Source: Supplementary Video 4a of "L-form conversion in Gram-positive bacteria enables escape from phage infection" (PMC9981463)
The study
The authors work with Gram-positive bacteria, mainly Listeria monocytogenes, and their phages. They examine how bacterial cells respond to phage infection and to purified phage endolysins, enzymes that cut the peptidoglycan cell wall, in media of different osmotic strength.

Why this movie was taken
It is one of several time-lapses of walled bacteria treated with purified endolysin, in either hypotonic or osmoprotective medium; this one is the osmoprotective condition. L. monocytogenes strain Rev2 (derived from EGD-e), carrying chromosomally integrated eGFP, was mixed with about 1 µM Ply006, the endolysin of Listeria phage A006, and immediately mounted on agar for imaging at 30 °C. The osmoprotective agar (DM3) contains succinate. The single panel appears to be phase contrast (grey) overlaid with eGFP (green), which is made by the bacteria themselves and marks their cell contents. The printed clock runs from 0.0 to 627.9 s over 484 frames, about 1.3 s apart. Scale bar 2 µm.

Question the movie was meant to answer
What happens to the shape, integrity and fluorescence of individual cells over time after endolysin is added in this medium?

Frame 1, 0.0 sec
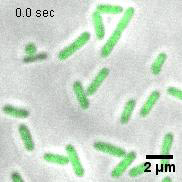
Each Listeria rod is a pressurised bag of cytoplasm held in shape by a thick, cross-linked peptidoglycan wall. The membrane alone cannot bear turgor, so the wall normally takes the load and fixes the rod form. Ply006, added from outside, can reach this exposed Gram-positive wall directly and cut it. In dilute medium, a weakened wall usually means the membrane bursts. Here succinate in the agar lowers the osmotic difference, so the experiment asks whether a cell can lose its wall and survive as an intact, probably spherical, body. Cytosolic eGFP reports integrity: it should stay while the membrane is sealed and vanish quickly if the membrane ruptures.

At clock zero nearly all cells are still intact, with straight sides, rounded poles, lengths of about 2 µm and eGFP filling them from end to end. The longest, about 4 µm, may be two daughters not yet separated. One cell is probably already breached, since the enzyme was added before imaging: a round body about 0.8 µm wide and full of eGFP sits on the side of a thin rod that is dim in eGFP but still dark in phase. That is how a rod would look while its membrane and cytoplasm push out through a side gap, although two separate cells in contact would look alike in a single frame. Elsewhere, any cutting under way has not yet visibly breached the wall.

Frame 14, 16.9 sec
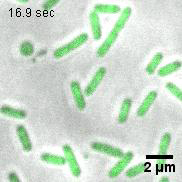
One cell is escaping from its cut wall as an intact sphere. The round body grows from roughly 0.8 to 0.95 µm across while the dim rod beside it shrinks to a faint short piece and a dot. This gain and loss together show cytoplasm moving from the rod into the sphere, most likely through a breach in its side wall. Ply006 presumably opened a local gap, and remaining turgor pushed the membrane out; freed from the wall, it rounds up. The transfer is gradual for about 13 s, then the near half of the rod empties into the sphere within two or three seconds and the remnant looks separate by 16.9 s. eGFP stays in the sphere, so its membrane has sealed or never opened, as osmotic support would allow.

The other cells keep rod shape and eGFP, so breaching is not synchronous. A new rod beside the short, pivoting one drifted or swam in; neither has divided.

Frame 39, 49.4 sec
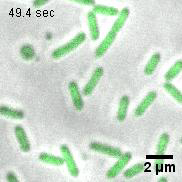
The escaped sphere is holding together without a rod-shaped wall for at least 30 s. It stays about 1 µm across and keeps its eGFP, so its membrane is sealed and it is neither swelling toward lysis nor visibly leaking. A 1 µm sphere has roughly the volume of a typical rod here, consistent with most of the cell's contents having moved into it. Succinate probably keeps water influx low enough for the bare or nearly bare membrane to cope.

The remnant has now separated completely: between about 22 and 27 s it moves away and becomes a compact dark dot, which then stays put. It may be a wall fragment turned on end, or a small vesicle with some trapped cytoplasm.

The other cells remain straight rods, so their walls still carry the load despite the same enzyme, perhaps because cutting has not yet reached a critical local gap. Their slight shared dimming fits bleaching or focus better than leakage.

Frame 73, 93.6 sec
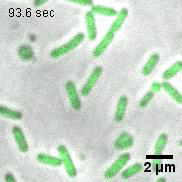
Two more cells lose the rod form, by different routes, within about 3 s of each other. The long, dim rod touching its neighbour fails in a single 1.3 s step, between 72.8 and 74.1 s, becoming an irregular bulky body with no rod left visible. At 93.6 s it is about 1.2 µm wide and still not round, so residual wall may be holding part of it. Its eGFP remains, so the membrane did not rupture widely. Its volume is close to that of the rod it came from, so little water need have entered: the wall gave way and the same cytoplasm took a new shape.

The second cell instead pushes a bright, 0.7 µm bleb from one pole, starting at about 75 s, while its rod portion shortens, thins and dims. Ply006 has probably opened a local polar gap through which the membrane, carrying eGFP, is extruding; the rest of the wall still shapes the remainder. The bleb stops widening within a few seconds and stays attached, with transfer incomplete.

The first sphere persists, still fluorescent, and the dot left by its rod drifts back toward it. Most other cells remain rods.

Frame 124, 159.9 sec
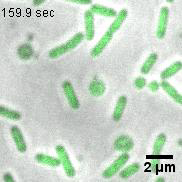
Wall failure is spreading cell by cell, and each breached cell relaxes into sealed, eGFP-containing spheres. One of the paired central rods is a normal rod at 94.9 s and a sphere of about 1 µm at 96.2 s, leaving a faint fragment that settles back against it. The sphere's volume is close to the rod's. So abrupt a switch after a long period of normal shape suggests that Ply006 weakens the wall unseen until a gap opens, then membrane tension quickly rounds the released protoplast.

The blebbing cell ends differently: at about 107 s its shortened rod portion does not drain into the bleb but rounds within one or two frames into a second sphere, and both then persist. At about 0.7 and 0.8 µm, the two together hold roughly the volume of the original rod. The membrane neck probably pinched and resealed, splitting the cytoplasm with little loss. The former bleb looks less dense in phase, perhaps because it took soluble eGFP but less nucleoid, though focus could contribute.

The bulky body rounds slowly, by about 138–160 s, and widens from about 1.2 to 1.3 µm, so as residual wall yields it has probably taken up water. The first sphere survives, though dimmer than its rod-shaped neighbours.

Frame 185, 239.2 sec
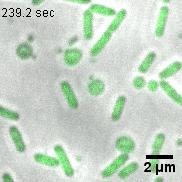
Ply006 has now opened another wall, this time near the middle of the 3 µm rod, and its contents leave through that gap into one sphere. The rod bends slightly before it fails, and at about 179 s a pale bleb emerges from its side, brightening as both halves dim. eGFP seems to leave ahead of denser material: the halves lose fluorescence but stay dark in phase, perhaps because nucleoid and ribosomes squeeze through more slowly. One half has collapsed to a dot by 200 s; the other drains more slowly, leaving a faint fragment by 239 s as the sphere widens by a tenth or more. Both halves feeding one sphere suggests no septum had sealed them apart, although a forming division site could have been the weak point.

A faint small body also appears at the lower pole of the long double rod, possibly a small extrusion, yet the rod keeps its shape.

Earlier spheres retain eGFP without bursting, but the first is no longer constant in size: it widens from about 1.0 to 1.15 µm while walled rods keep their width. Water is probably entering slowly now that no wall resists it. Its paler centre could come from this, from internal rearrangement or from focus.

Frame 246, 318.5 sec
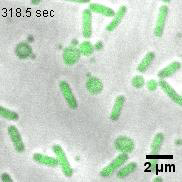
Ply006 now breaches one half of the long double rod, and only that half collapses. At about 268 s a bright bleb bursts from the lower pole, and within some 5 s the lower half has become a bright sphere of about 1 µm and a darker, weakly fluorescent body of about 0.6 µm. The upper half keeps its rod form and its eGFP. A completed septum therefore probably already sealed these two daughters apart, unlike the 3 µm rod whose halves drained into one sphere. The new sphere roughly matches one daughter's volume, so little cytoplasm seems lost; the smaller body may be cytoplasm pinched off or left in residual wall.

The upper daughter is not untouched. It stays straight for about half a minute, then bows gently by 307–318 s, which may be its own wall beginning to yield unevenly.

The breach opened at the pole where the faint body sat, but that body remains behind unchanged, so whether it was an early extrusion at a weak point or unrelated debris is unclear.

The 3 µm rod's last fragment has compacted to a dot. Its sphere now touches the new one without visibly fusing, and none of the established spheres has burst by 318 s. Most other rods still hold their shape.

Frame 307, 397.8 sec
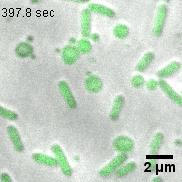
Ply006 has now unwalled the upper daughter of the double rod, the sister that survived the first breach, and its wall yields visibly before it fails. Already bowed at the start of this interval, the cell bends further and stays curved for about a minute with its eGFP retained. Then, between 377 and 378 s, most of its contents burst into a bulb at the lower end; the remaining stub drains within a few seconds and the body is round by about 391 s. Uneven cutting probably let one flank stretch more under turgor, bending the rod until a gap opened, as the slight bend of the 3 µm rod before its breach also suggests. The final release is thus much faster than the weakening. The sisters breached about 110 s apart, which supports a closed septum between them.

The sphere, about 0.9 µm wide at half its peak fluorescence, has a volume close to the rod's, so most cytoplasm was kept and little water has entered yet. No obvious wall remnant stays attached.

The small fluorescent body left by the lower daughter jumps to the end of the neighbouring upright rod as its sister cell collapses, apparently as a separate, sealed vesicle. Touching spheres remain distinct, none has burst, and most remaining rods keep their shape.

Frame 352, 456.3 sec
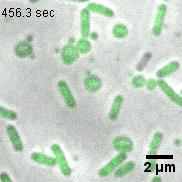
One rod now dies by membrane rupture, the first clear lysis in this movie. Within about 2.6 s, between 400.4 and 403.0 s, the short rod beside the two spheres of the blebbing cell loses all visible eGFP, while its neighbour keeps all of its own, so bleaching cannot explain it. No new sphere of comparable volume appears, so its cytosol was probably released rather than moved into a protoplast. Nothing foretold this: the rod had not widened or bent more than intact rods nearby.

The emptied cell stays rod-shaped but slightly thinner, as expected if turgor was lost while most of the wall survived. Ply006 probably opened a gap too narrow or abrupt for the membrane to squeeze through and reseal, so it tore there. The ghost remains grey, darkest near its poles, suggesting that soluble eGFP escaped while denser material, perhaps nucleoid and ribosomes, was trapped. Its lower half then pales slowly, so some of that material is probably still leaking.

Succinate therefore does not guarantee survival. The established spheres still hold eGFP, and no other rod visibly fails.

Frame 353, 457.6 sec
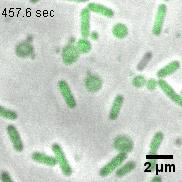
No cell visibly breaches, rounds up or lyses over this 1.3 s. The walled rods keep their form, the eight established spheres keep their outlines and eGFP, and the lysed rod stays an empty, rod-shaped ghost. The slightly darker, softer look of many cells is shared by rods and spheres and fits a small focus change, so it is not evidence of leakage.

The stillness says little about whether the remaining rods resist Ply006. Several earlier rods did lose their form within a single step of this length, so a breach could have shown here; but only a handful of such events are spread over more than seven minutes, so a quiet step is what one expects. Each came after minutes of exposure with most of the rod's shape intact, so a rod that looks normal here may already be weakened. The spheres' stability fits sealed membranes. The touching pair near the top group still shows no clear fusion.

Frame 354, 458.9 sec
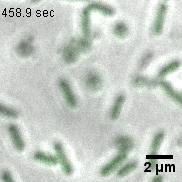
No cell visibly breaches, fuses or lyses in this 1.3 s. Walled rods, spheres and even the empty ghost all blur and darken together, which means a loss of focus rather than a wave of membrane rupture. The one real lysis here emptied a single rod while its neighbours kept their eGFP, whereas now some eGFP signal remains in rods and spheres alike and the rods keep their length and position. The weaker fluorescence therefore cannot be read as leakage, and a small loss from any one sphere would be hidden.

The protoplasts' apparent shrinkage and the merging of touching pairs are equally unreliable, so neither osmotic shrinkage nor fusion is shown. The sphere near the centre of the field switches from a paler to a dark middle within this one step. That favours focus over internal rearrangement for the pale centre noted earlier in the first sphere, and weakens my reading of the bleb's low phase density as missing nucleoid.

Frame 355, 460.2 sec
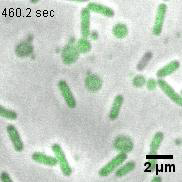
Nothing breached, fused or lysed in this 1.3 s. The eGFP returns at once in every walled rod and in all eight protoplasts as focus recovers, so their membranes had stayed sealed. Leaked protein could not refill the cells this fast. The ghost is the exception: its rod-shaped outline sharpens but stays free of eGFP, confirming that its earlier loss was true membrane rupture.

The protoplasts are again about 0.8–1.4 µm wide, so their apparent shrinkage was not osmotic. The bleb-derived pair shows two separate outlines, and the touching spheres near the top group remain distinguishable, so there is still no sign of fusion.

Most protoplasts look paler than the rods, and the isolated one with wall or membrane fragments attached is the dimmest. Swelling may have diluted its eGFP, or some may have escaped through a brief, resealed tear; bleaching alone would not single it out.

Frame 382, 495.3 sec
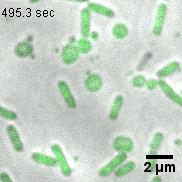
The protoplasts stay sealed: over 35 s all eight keep their eGFP with no clear change in size, and no further rod rounds up or lyses. They are not all at the size at which they formed, however. The isolated central one was about 1.0 µm wide when released and is now about 1.2 µm, while walled rods have kept their width. Water is therefore probably still entering, but slowly enough that the membrane copes, as expected if the succinate medium leaves only a small osmotic difference. Touching spheres still keep separate outlines. The small vesicle beside the upright rod of the top group also holds its eGFP, supporting a pinched-off, sealed body.

The ghost keeps losing material from one end. Its lower half has paled steadily since lysis and by 495 s is clearly thinner and fainter, while the upper pole stays dense. Trapped cytoplasm is probably escaping at the lower end, perhaps as the wall gives way further, though tilt could contribute.

Most protoplasts now match the rods in brightness, so their paleness in my last note was mostly focus; only the isolated first sphere remains dimmer. The rod above the bleb-derived pair looks slightly uneven in outline, possibly early wall weakening.

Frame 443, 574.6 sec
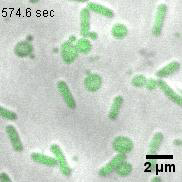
Ply006 is still releasing new protoplasts while it takes apart the wall of the dead cell. The short rod in the group of three at the bottom loses its form between about 508 and 549 s, shortening and becoming irregular before rounding into a sphere about 1.2 µm wide. It keeps its eGFP, so its membrane sealed. The sphere's volume seems to exceed the rod's, suggesting some water uptake unless it is flattened. This release is slower than earlier ones, perhaps because residual wall yielded gradually.

Its longer neighbour now has a broadened, fluorescent upper half while the lower half stays rod-like, so a side breach is probably beginning, though overlap with the new sphere could exaggerate the bulge.

The ghost loses its rod outline between about 536 and 562 s, leaving scattered grey debris. With no turgor or sealed membrane, only the wall remnant held its contents together, so this supports continued wall cutting.

The earlier protoplasts persist without bursting. One rod in the lower pair looks newly kinked, possibly from uneven wall weakening.

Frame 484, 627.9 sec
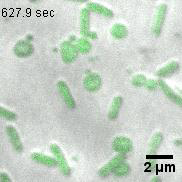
By the end of the recording, the wall-free cells remain sealed: all nine protoplasts persist and keep eGFP, and no further rod rounds up or lyses over these 53 s. The earliest has lasted about ten minutes, so succinate probably lets a membrane survive long after Ply006 has removed its mechanical support. That first protoplast loses sight of its lower attached fragment by about 619 s, perhaps through detachment or further wall digestion, without losing the cell's remaining eGFP.

The touching protoplasts near the top group blur at their contact, but one stays brighter than its less rounded neighbour. Fusion would let soluble eGFP mix within seconds, so their cytoplasms probably remain separate.

The bottom rod's broad upper half does not develop into a bleb, and the kinked rod looks straighter, weakening my earlier suggestions of imminent breach. Many rods still hold their shape, showing that wall failure remains asynchronous, whether from unequal enzyme exposure or differences between walls.

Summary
*Listeria*'s peptidoglycan wall carries turgor and imposes the rod shape. Ply006 presumably weakens it, mostly unseen, until a local gap opens; the membrane then extrudes, reseals and rounds up as a protoplast. One cell was already escaping at 0–17 s. Others breached at 73–75 s (two, one first forming a polar bleb), 95–96 s, 179–200 s (a mid-cell breach, its second half draining until about 239 s) and 268–273 s (the lower daughter of a double rod). The upper daughter bowed from about 307 s, breached at 377–378 s and was round by about 391 s. A last cell rounded slowly at 508–549 s. Eight cells thus gave nine eGFP-containing, mostly round bodies, because the blebbing cell split in two. One rod lysed at 400–403 s, losing eGFP but keeping its shape until its ghost broke up at 536–562 s. No established protoplast burst by 627.9 s, and over a dozen rods kept their shape.

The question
The movie answers clearly for cells that breached: they change from rods to spheres asynchronously and usually stay sealed. Three lost the rod form within one 1.3 s step; others took from a few to tens of seconds. The 0.0, 159.9, 397.8 and 627.9 s frames show protoplasts accumulating and retaining eGFP; the first lasts ten minutes, though dimmer. The 460.2 s frame shows the exception, a rod-shaped ghost without eGFP. The same study's hypotonic movie is a useful contrast: there too rods treated with Ply006 become fluorescent spheres, but these vanish one by one, and none of the bodies fluorescent at the start remains at 536 s. Osmotic support therefore seems to change the protoplasts' survival rather than their formation. The wider answer is still partial: many rods had not breached by the end, there is no enzyme-free movie here, and sealed membranes do not prove viability or regrowth.

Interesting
1. One rod became two sealed spheres (75–108 s), which together hold about the original rod's volume. Wall breach might therefore multiply compartments, perhaps leaving one without a chromosome. The split is fairly certain; DNA content is unknown. Label nucleoid and membrane, then follow each sphere in growth medium.

2. The joined daughters breached about 110 s apart. A closed septum probably isolated their cytoplasms, so one breach spared the sister, whereas both halves of the 3 µm rod drained together. I am moderately confident. Bleach eGFP in one half before adding enzyme, and stain septa.

3. Most protoplasts form at about the parent rod's volume and then enlarge slowly: the first goes from 0.93 µm at 17–94 s to about 1.26 µm at the end, the central one from 1.0 to 1.26 µm, and the bleb-derived pair from about 0.7–0.8 to 0.85–0.95 µm. Walled rods keep their width, and the bulky body stays at 1.3 µm after 160 s, so focus alone does not explain it. Water or succinate is probably entering slowly; flattening could contribute, so confidence is moderate. Measure volumes by confocal membrane imaging while varying succinate or using an impermeant osmolyte.

